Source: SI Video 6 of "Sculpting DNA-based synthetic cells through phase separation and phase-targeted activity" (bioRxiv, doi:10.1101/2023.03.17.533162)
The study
The authors build cell-like objects, with no living cells, from cholesterol-bearing DNA nanostars. Mixed A2 (35 bp arms, carrying a DNA template) and B1 (50 bp arms) stars form condensates with an A2-rich core and a B1-rich outer phase. These are coated with small lipid vesicles, then B1 is removed with an invader DNA strand before filming.

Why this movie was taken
It is one of the transcription examples with a labelled lipid shell (Videos 5-7). T7 RNA polymerase and transcription mixture are added at time 0; the template codes for the Broccoli RNA aptamer. Left: Broccoli bound to the dye DFHBI (cyan, epifluorescence), reporting the RNA product. Middle: lipid shell labelled with Texas Red DHPE (red, epifluorescence). Right: bright field. The printed clock runs from 0 to 1220 min over 44 frames. Scale bar 20 µm. Whether this object is also the one shown in a figure is not certain.

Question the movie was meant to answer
Where and when does Broccoli signal appear, if at all, and do the lipid shell and the material inside it change during the reaction?

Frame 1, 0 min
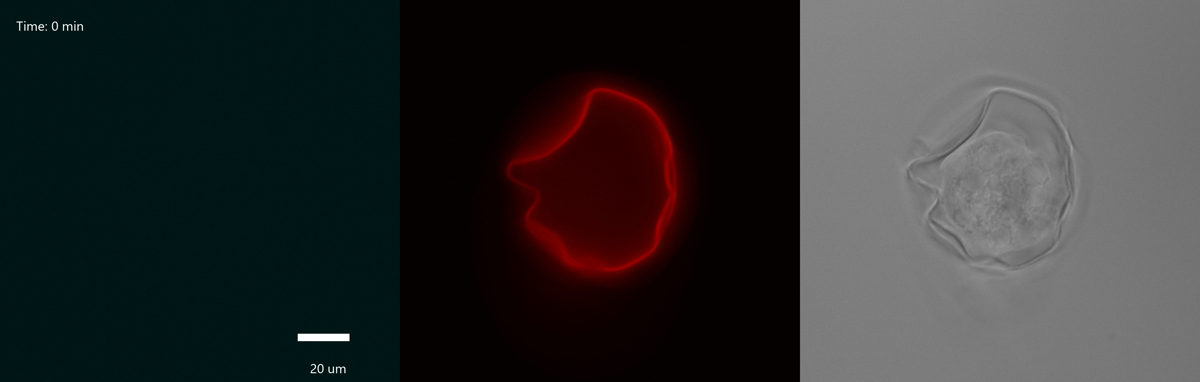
This synthetic cell has no living parts: a condensate of A2 DNA nanostars, held together by their cholesterol tips, sits inside a shell built from small lipid vesicles. The A2 core carries the DNA template, so it acts as a crude nucleus. T7 RNA polymerase, nucleotides and DFHBI come from outside and must reach that core. There the polymerase should copy the template into Broccoli RNA, which folds and makes DFHBI fluoresce. The experiment therefore asks whether the shell lets the machinery in, whether the RNA product stays in the core, fills the space around it or escapes, and whether shell and core survive the reaction.

At time 0 the system is assembled but silent, with no Broccoli signal above background. The Texas Red lipid forms a continuous-looking rim, roughly 65–70 µm across, so the shell has outlasted B1 removal. It is loose and buckled, with a deep fold and a pointed projection on one side, probably because the B1 phase that supported it has gone. Bright field shows a granular, rounded core about 50 µm wide, separated from the shell by a clear space on its upper side and lying closer to it elsewhere. An unbroken rim at this resolution does not tell us whether the shell is sealed, since gaps between vesicles could still admit the polymerase.

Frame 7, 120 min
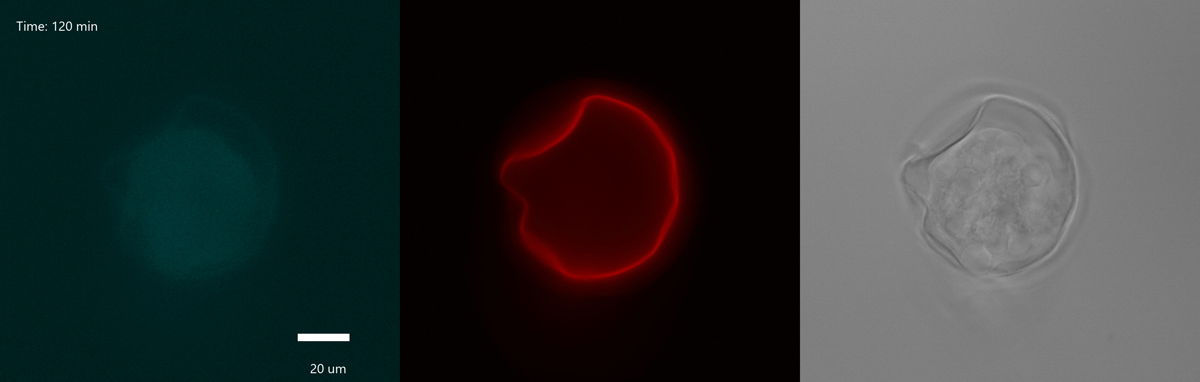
The core has begun transcribing, so T7 RNA polymerase and nucleotides have reached the A2 template despite the lipid coat. Broccoli signal is barely detectable at 20 min, clear by 40 min and still rising at 120 min. It is strongest across the core, where RNA is probably made and slowed or held by the DNA network. A weaker signal extends through the space out to the shell, and a faint rim traces the lipid from about 40 min, where RNA or dye may collect or light may refract. The surrounding solution brightens from early on too. That fits RNA leaking outward, though RNA made elsewhere, DFHBI background or out-of-focus light could contribute.

The core also swells, from about 50 to 55 µm wide, and its fine grain gives way to rounded domains with distinct outlines, a few of which were faintly visible at the start. Accumulating RNA may draw in water, or the transcription mixture may loosen the cholesterol-linked network; this movie cannot separate them. The shell stays continuous and unfolds: its small wrinkles smooth out, its projection becomes blunter, and the cross-section it encloses grows by about 13% while the length of its outline hardly changes. The lipid coat is therefore opening its folds rather than stretching, pushed by the swelling core or inflated osmotically.

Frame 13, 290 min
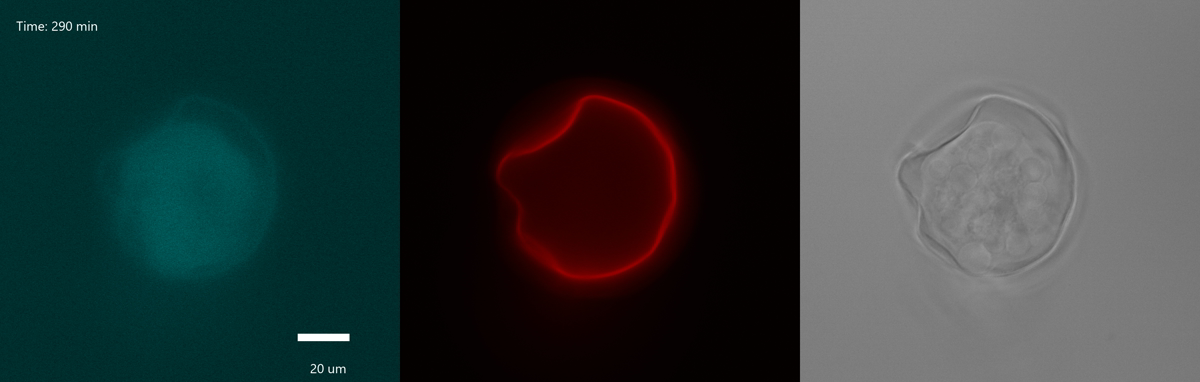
The A2 core keeps transcribing, and Broccoli RNA builds up in it faster than it leaves. The core's excess over the solution nearly doubles between 120 and 290 min without a clear plateau, so polymerase and nucleotides have not yet run out. The signal stays highest across the core and much lower in the space beneath the shell, which suggests that the DNA network slows or binds the RNA. A dimmer off-centre patch, hinted at by 120–140 min, becomes clearer. It lies over the core's dark granular middle, perhaps where the network is more dilute or the core is thinner.

The surrounding field also brightens, consistent with RNA escaping through the lipid coat, though RNA made elsewhere or DFHBI background may add to it.

The core expands about 2 µm further into the free space on its upper side, and its rounded domains become larger and sharper, mostly near its edge. They could be water-rich pockets, as in vacuolated DNA nanostar droplets (PMC10275875), or swollen lobes of the network. The largest one is as bright in Broccoli as the core beside it, so it is not obviously empty of RNA, although blur through the core's depth limits that test. The shell finishes unfolding: it gains only a few percent in cross-section, the recess beside its blunt projection flattens, and then its shape steadies.

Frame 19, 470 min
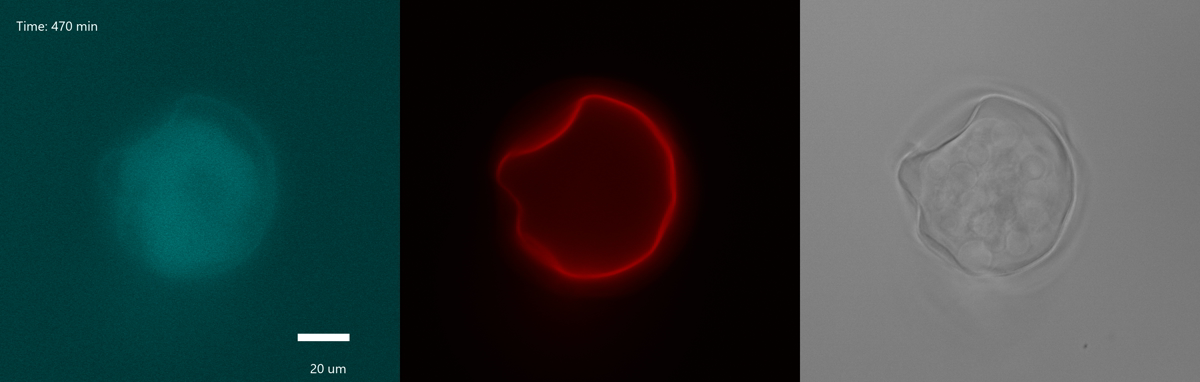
The A2 core is still gaining Broccoli RNA nearly eight hours in, but more slowly. Its excess over the solution grows by only about a sixth between 290 and 470 min, at less than half the earlier rate. The core still brightens more than the solution does, with no burst, although part of its gain may be out-of-focus light from the brighter solution. The balance between making RNA and losing it is therefore tightening: synthesis may be slowing, or more of the new RNA may be leaving through the lipid coat. The solution's own rise cannot decide this, because other synthetic cells, free template or DFHBI background could feed it. RNA still concentrates in the core, so escape has not erased the core's retention.

The dimmer off-centre region persists, consistent with a lasting difference in network density or thickness rather than flicker. Between the rounded domains, the core's texture becomes smoother and fainter, as expected if the DNA network is slowly hydrating and relaxing. The core's upper side creeps outward by another 1–1.5 µm, so swelling is slow but not finished. The shell does not follow: it keeps its outline, fold and blunt projection, so RNA accumulation is not inflating or rupturing it.

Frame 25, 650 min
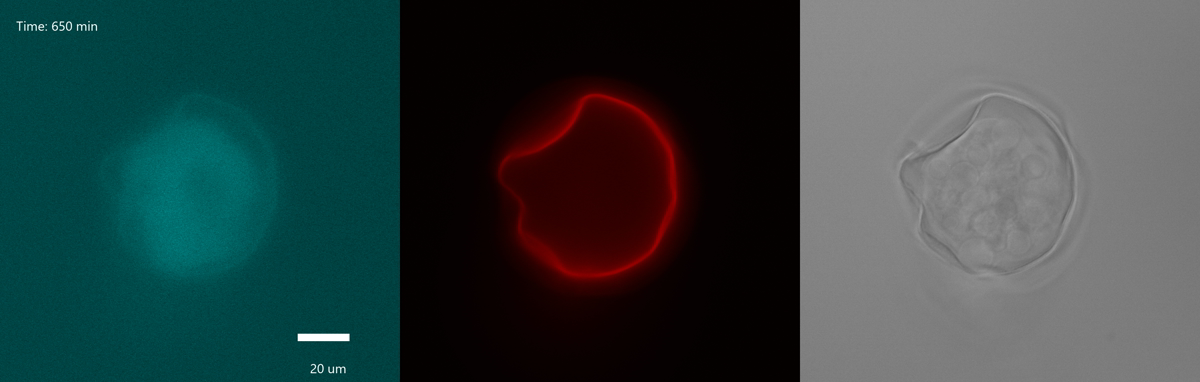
The A2 core seems to have reached its limit for holding Broccoli RNA. Its excess over the solution stops growing at about 500 min and stays flat, while the core and the surrounding solution brighten by about the same amount. Either synthesis has slowed, or RNA leaves as fast as it is made; total core brightness cannot tell these apart, because the brighter solution above and below adds to it. Beyond a narrow halo around the shell, which blur alone could give, the solution shows no gradient that would mark this object as its source. Escaped RNA would have to spread quickly, and synthetic cells outside the field, free template or drifting DFHBI background could contribute too.

The core has also stopped expanding. The dimmer off-centre region and the rounded domains persist, though domain edges soften slightly. The shell begins to slacken after about 530 min: its projection draws in by just under 1 µm and its cross-section shrinks by about 2%, a small reversal of the early unfolding. Whatever held the coat open, core pressure or an osmotic difference, is probably easing, with no sign of rupture.

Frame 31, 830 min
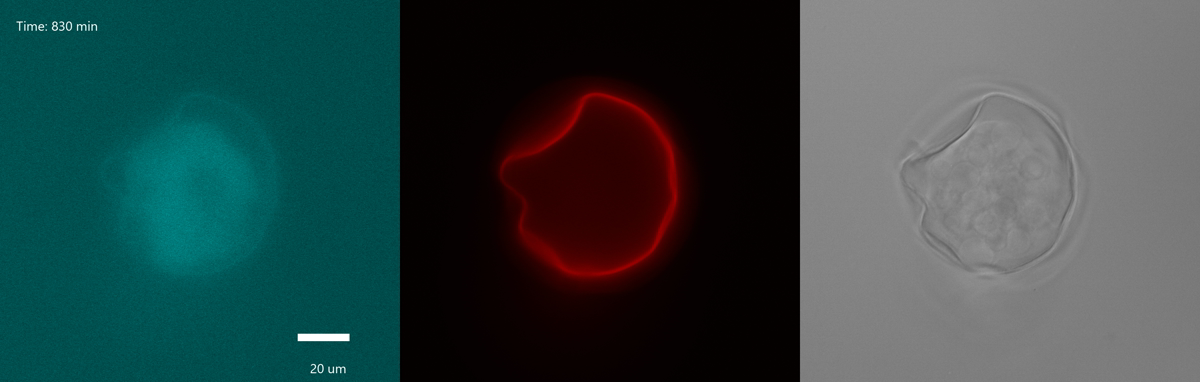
The A2 core still holds Broccoli RNA above its surroundings nearly 14 hours in, but its excess does not grow between 650 and 830 min, because core and solution brighten together. The core is probably near a steady state in which new RNA replaces what leaves, or synthesis there has nearly stopped and bound RNA remains.

The space beneath the shell stays far dimmer than the core. It exceeds the solution by only about a quarter as much as the core does, and part of that is the core's own blur. That suggests the lipid coat is not holding a large pool of RNA, and that the DNA network does most of the retaining. It does not show which way RNA crosses the coat, since RNA made elsewhere could also raise the outside signal.

The core now begins to contract: its upper edge withdraws by about 1 µm and its Broccoli-bright area shrinks by several percent, while its texture and rounded domains stay much the same. The lipid shell keeps slackening alongside it. The recess beside the projection deepens again and faint dents return to the opposite flank, although the outline keeps its length. The coat is therefore refolding slightly, undoing part of its early smoothing, perhaps because the core or an osmotic difference supports it less.

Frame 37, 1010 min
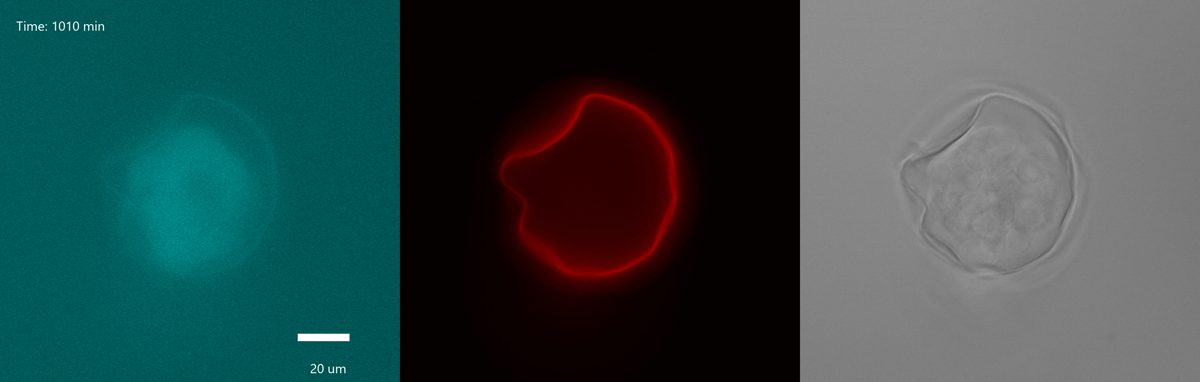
The A2 core keeps its store of Broccoli RNA while the whole system slowly brightens, so transcription may still be continuing somewhere in the sample after almost 17 hours. Core and outside solution rise together in small steps between 830 and 1010 min, and the core's excess stays roughly constant. Much of the core's apparent gain could therefore be light from solution above and below it. This fits the near-steady state proposed earlier, but cannot show whether this core is still the source.

The core's contraction becomes plain. Its upper boundary withdraws another 2 µm or so from the shell, and from about 860–920 min its flank opposite the projection, until now close to the shell, also pulls away. The Broccoli edge and the bright-field edge move together, so a slight focus change is a weak explanation. Its internal domains crowd together and look more mottled. The DNA network is probably compacting as water leaves, or its domains are rearranging. The lipid shell has stopped slackening: it keeps its outline, fold and projection and does not follow the core inward, which suggests the two are not tightly coupled there.

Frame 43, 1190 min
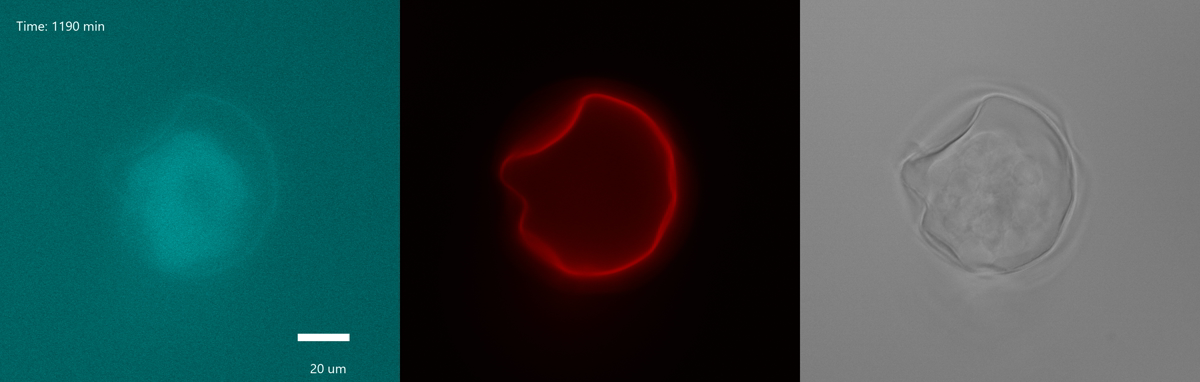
The A2 core keeps contracting while still holding Broccoli RNA. Its boundary draws in by another 1–2 µm on the upper side and about 2–3 µm on the flank opposite the projection, opening a wider gap beneath the shell, and its rounded domains become smaller and more closely packed. The shell stays equally sharp in bright field, so focus drift is a weak explanation. The DNA network is probably losing water and compacting, perhaps as nucleotide use changes the free magnesium or as RNA leaves; neither is measured here.

Core and solution brighten by similar small amounts, so the core's excess does not grow despite compaction. That argues against strong net RNA accumulation there, though synthesis balanced by escape remains possible. The off-centre dim region persists. The lipid shell keeps its fold and projection, so it stands as a self-supporting coat even as the core withdraws, without visible rupture after almost 20 hours.

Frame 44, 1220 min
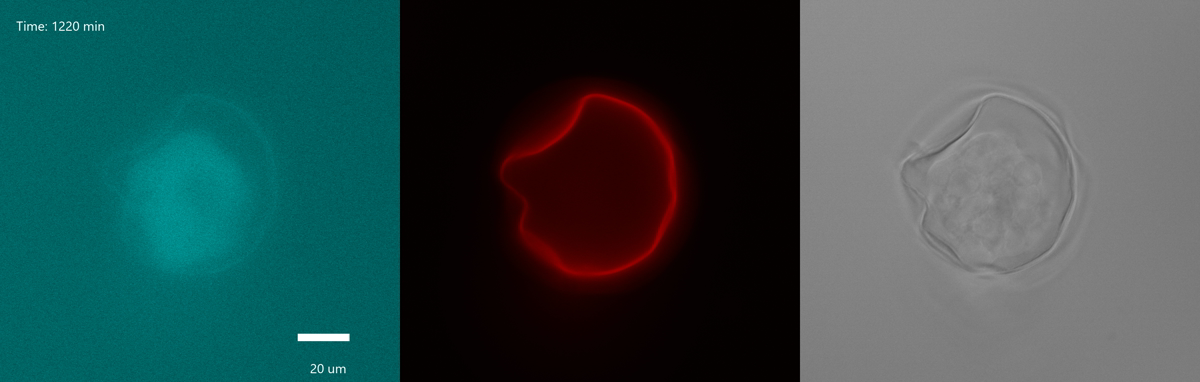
The synthetic cell does not visibly change over these last 30 minutes. The A2 core still holds Broccoli RNA above its surroundings. Core, space and solution all brighten by the same small step, which says nothing about the core itself, and any further contraction is too small to separate from frame-to-frame variation. The core is therefore changing slowly, if at all, and has neither dissolved nor abruptly lost its RNA. This frame alone cannot show whether polymerase is still working or the core is simply keeping RNA made earlier.

The space beneath the shell stays much closer to the outside solution than to the core in Broccoli signal, which again points to the DNA network, rather than the lipid coat, as what retains RNA. The lipid shell keeps its fold and blunt projection, and the core's crowded domains persist. Over the whole movie, Broccoli rises in the core and, more weakly, in the solution from the first hour on. The core swells, remodels and then contracts to about its starting size, inside a shell that unfolds early, refolds a little and never visibly ruptures.

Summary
This synthetic cell is a condensate of A2 DNA nanostars inside a folded coat of lipid vesicles. T7 RNA polymerase, nucleotides and DFHBI enter from outside, and the polymerase copies the template carried by the DNA network into Broccoli RNA. At 0 min there is no Broccoli signal. It is barely detectable at 20 min, clear by 40 min and strongest in the core; the solution brightens more weakly from the same hour. The core builds up RNA quickly until about 290 min and more slowly until about 500 min. From then on the solution brightens as fast as the core, so the core's excess stays flat, as expected if escape balances synthesis or if synthesis there has slowed. The core swells until about 500 min, with rounded domains already distinct by 120 min. It begins to contract between 650 and 830 min, clearly so after about 860 min, and by 1220 min is close to its starting width. The lipid shell unfolds early, enclosing about 16% more cross-section by 290 min at nearly constant outline length. It refolds slightly between about 530 and 830 min, then holds its shape without visible rupture.

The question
The movie answers this partly. Broccoli appears in the core within the first hour (absent at 0, clear by 40 min), and the core stays brighter than its surroundings through 290, 650, 1010 and 1220 min. The solution also brightens steadily, but the movie cannot show how much of that RNA came from this core, was made elsewhere, or is only DFHBI background. The material inside clearly changes: it swells, forms domains and later contracts. The shell changes modestly, unfolding by 290 min and partly refolding by 830 min. Without a control lacking polymerase or template, none of these structural changes can be tied to transcription.

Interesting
First, the core swells and then shrinks while its Broccoli excess stays flat, so RNA content alone does not set its size. Nucleotide, magnesium or salt changes may alter the DNA network. I am fairly sure of the size change and unsure of its cause. The core in companion Video 5 also withdraws late inside its shell, but the one in Video 7 hardly does. Omitting polymerase, and separately varying free magnesium, would test it.

Second, shell and core are only loosely coupled. The shell's slight refolding overlaps the start of core contraction, but it stops by about 830 min, before most of the core's withdrawal. In Video 7 a deep shell fold opens into a sphere between 60 and 120 min although the core stands clear of the shell, so pressure from a swelling core is not needed, and osmotic inflation becomes the more likely cause of early unfolding. I am moderately sure, since only one plane is visible. Osmotic shocks with confocal stacks would test it.

Third, a faint rim in the Broccoli channel follows the shell from about 40 min but is absent at 0 min, when Texas Red is already bright. That argues against simple bleed-through and suggests RNA or dye collecting at the lipid, perhaps on leftover cholesterol-DNA. Confidence is low, because the shell could also refract light from the brighter solution. Purified Broccoli and DFHBI alone, added to template-free shells, would test it.

